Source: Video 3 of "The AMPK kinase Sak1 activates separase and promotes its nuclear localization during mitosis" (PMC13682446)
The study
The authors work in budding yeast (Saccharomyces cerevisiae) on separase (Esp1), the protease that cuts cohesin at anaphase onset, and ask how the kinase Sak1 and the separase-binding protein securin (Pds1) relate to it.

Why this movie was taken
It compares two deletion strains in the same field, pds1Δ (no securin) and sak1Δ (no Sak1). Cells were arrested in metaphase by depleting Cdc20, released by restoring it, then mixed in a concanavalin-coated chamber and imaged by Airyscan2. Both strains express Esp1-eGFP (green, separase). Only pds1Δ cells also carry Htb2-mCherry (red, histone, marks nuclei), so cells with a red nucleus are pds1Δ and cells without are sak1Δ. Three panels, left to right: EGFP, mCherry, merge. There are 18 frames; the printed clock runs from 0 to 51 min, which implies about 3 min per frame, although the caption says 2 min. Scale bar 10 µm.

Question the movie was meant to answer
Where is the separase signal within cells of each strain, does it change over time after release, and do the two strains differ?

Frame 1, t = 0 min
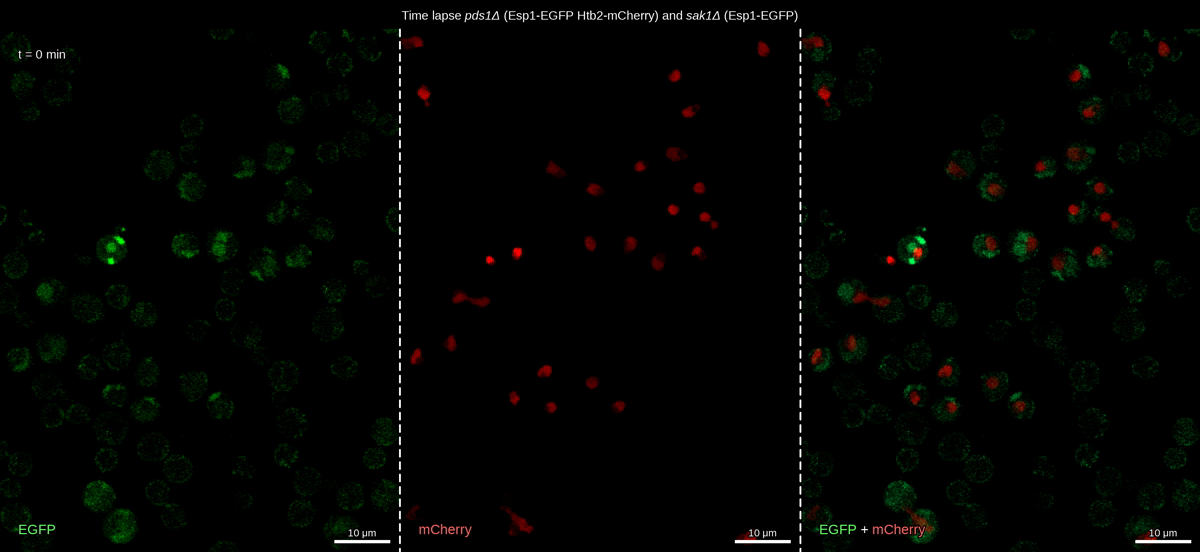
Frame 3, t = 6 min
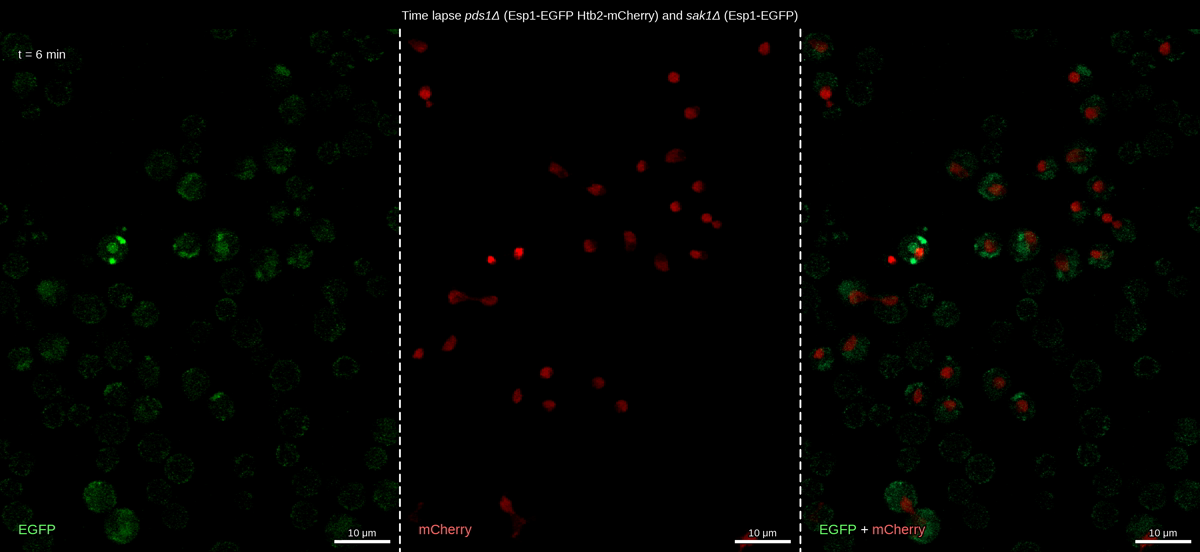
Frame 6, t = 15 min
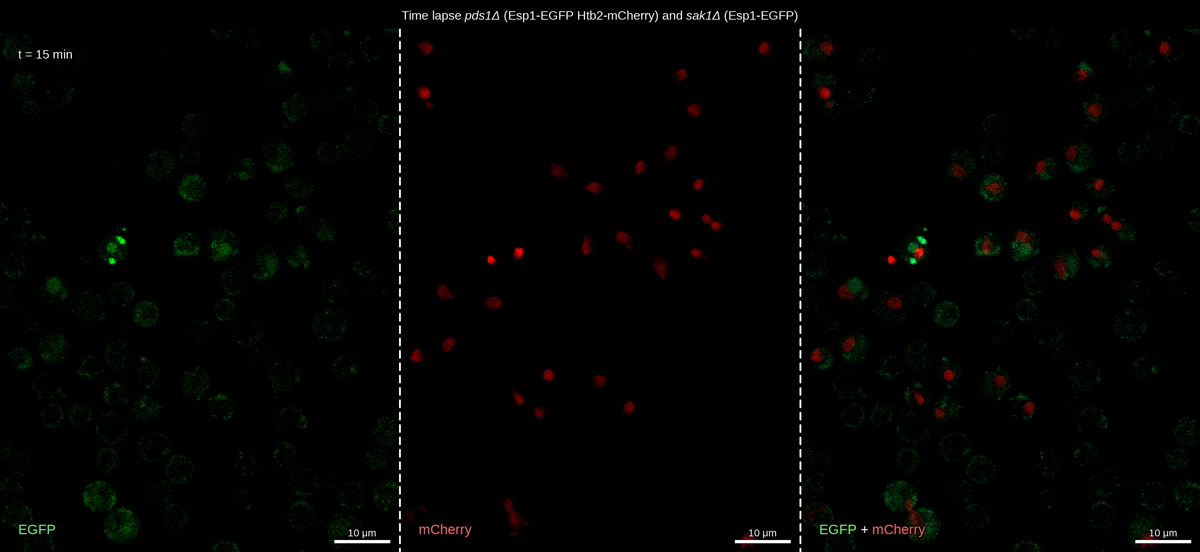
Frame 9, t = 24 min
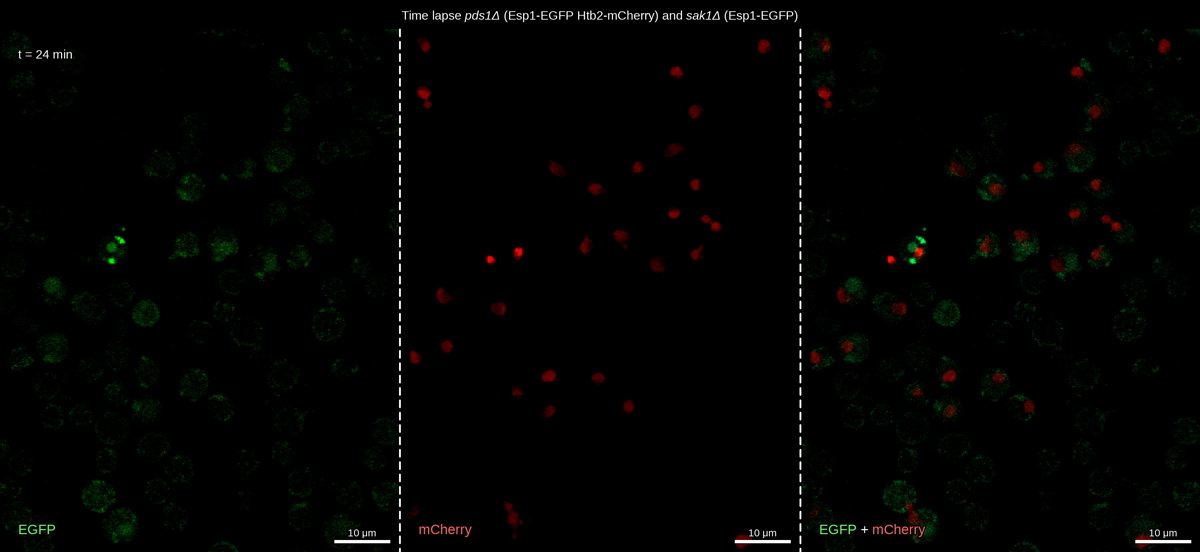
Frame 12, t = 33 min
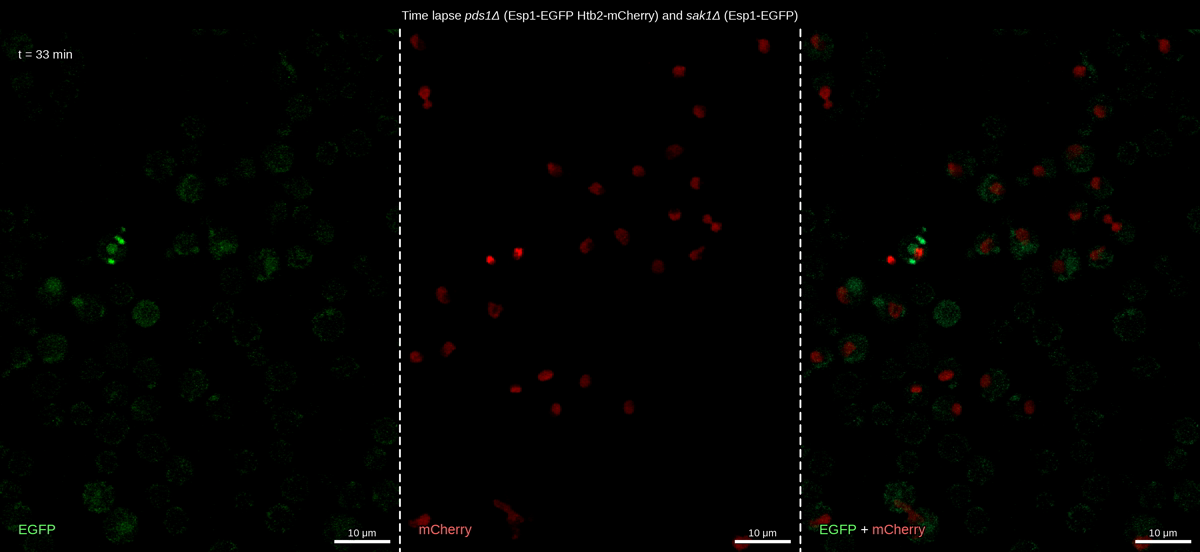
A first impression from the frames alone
Much of the pds1Δ Esp1 signal sits in round, persistent bodies beside the nucleus rather than evenly in the cytoplasm. Seen in frames: rounded Esp1 areas, a few µm wide in the clearest cases, lie against the histone mass and persist for the whole movie. In the first divider one stays with one half. Their size and smooth outline suit a vacuole better than a nucleolus or spindle structure. Inference: without its chaperone-like partner securin, Esp1 might be misfolded and sent to the vacuole, leaving stable free GFP. The movie's apparent cytoplasmic separase could then be partly degraded protein or autofluorescence.

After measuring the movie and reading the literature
Separase patches beside nuclei in securin-less yeast
In a few securin-less yeast cells in one movie, green separase signal gathers in patches about 3 micrometres wide beside the chromatin; what the patches are is untested, and half of the six that were followed faded faster than the field as a whole.

Three tests this idea needs do not exist in the data: a vacuole marker, an untagged pds1Δ control, and a blot reaching free GFP. The uncropped membrane ends near 95 kDa. What follows is therefore a location finding only.

Separase normally gathers in the mitotic nucleus with help from securin. In this one movie of securin-less cells, the green peak lies on chromatin in 1 of 22 nuclei in frame 1. Wild-type nuclei give 11 of 15, 27 of 28, 9 of 15 and 13 of 19 in four other movies. The score loses meaning once signal bleaches: Video 6 wild type later drops to 9 of 24.

The claim of round, persistent bodies in many cells is too strong. A roundness rule finds them in about 14 of 68 nucleus-frames, roughly five nuclei per frame, against 1-3 per 44-85 in wild type. A stricter threshold gives 6 of 68, near the 2 of 44 of Video 5, and the rule misses the clearest body. That body, in the first divider, is 2.9 µm wide, nearly circular and kept by the left half after division. Two central cells have patches of similar size but less round. Of six hand-picked patches followed over frames 6-18, two outlast the field's fading, one matches it and three fade faster. Other cells are evenly green. The brightest cell has a near-saturated immobile blob and may be dying.

Size, position and inheritance would suit a vacuole, but intact cytoplasmic separase crowded beside the nucleus fits about as well, especially in a thick optical section. Autofluorescence of sick cells remains open: the only untagged control has securin, one bright unmarked cell exists in the same field, and red signal in the patches is low in some and present in others. Misfolding, vacuolar delivery and degradation are all untested. The paper reports that full-length Esp1-eGFP is not reduced without securin, which argues against wholesale loss.

The source paper, the nearest work I opened, already reports lost nuclear enrichment and cites earlier work for it. Its text does not describe the patches, and its cytoplasm is simply cell minus nucleus. Figures 6A and 7A could not be opened. Four separase searches found no vacuolar separase, within open-access abstracts.

Verdict: a real but minority pattern in one movie, cause undecided. Imaging untagged pds1Δ, a vacuolar dye, and a GFP blot run to low weight with and without Pep4 would settle it.

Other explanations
Exclusive probabilities for the clearest bodies, the rest after 0.30 for vacuolar Esp1-GFP. (1) Intact cytoplasmic Esp1-eGFP, crowded beside nucleus and organelles, 0.30; more likely for the irregular patches. For: known mislocalisation, full-length band, evenly green cells, thick section. Against: patch-to-surround 5-12 in the hand-picked cells. (2) Vacuolar or dying-cell autofluorescence, 0.25. For: the only untagged control is PDS1+; near-saturated immobile blob; one bright lasting unmarked cell; paper uses W303 as its WT, commonly ade2 (established knowledge, not checked for these strains), and ade1/ade2 pigment is vacuolar (PMC8407705 abstract). Against: few such bodies in WT red cells of other movies; little red in the first divider (0) and c4 (0.5). That is weak evidence, because red display is scaled to bright histone, and c3 3.9, top 4.8, c2 13.6 are not zero. (3) Cytoplasmic aggregate, 0.08. (4) Histone-free nucleoplasm or nucleolus, 0.07. Noise alone: rejected for the first divider, which recurs across frames.

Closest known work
Nearest opened: PMC13682446, the source. Same: loss of nuclear Esp1 in pds1Δ. Differs: no bodies described in the text read. Left as new: only the minority perinuclear patches, of unknown nature. It cites Jensen 2001, Hornig 2002, Agarwal 2002 for reduced nuclear Esp1 and Funabiki 1996/Jallepalli 2001 for securin folding and stabilising separase; originals not opened. PMC12128659, passages opened: GFP is stable in the vacuole and free GFP marks vacuolar delivery; not about separase. Abstracts only: PMC10760073 (securin and separase dynamics), PMC5880407 (Esp1 phosphorylation). Four separase/securin searches surfaced no vacuolar separase; these cover open-access titles and abstracts only.

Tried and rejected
Any-patch count: positive in 84-98% of WT nuclei early, no use. Roundness count: separates strains at one threshold, weaker at a stricter one, and missed the clearest body. Bleaching as a test of free GFP or autofluorescence: retention over frames 6-18 ranges from about 0.13 to 0.82, and WT fields bleach faster overall, so it does not decide. Apparent early rises in body intensity: mis-seeded tracks. Red signal in bodies: weak test, mixed result. The sak1Δ score was not run; the remaining call budget was kept for filing.

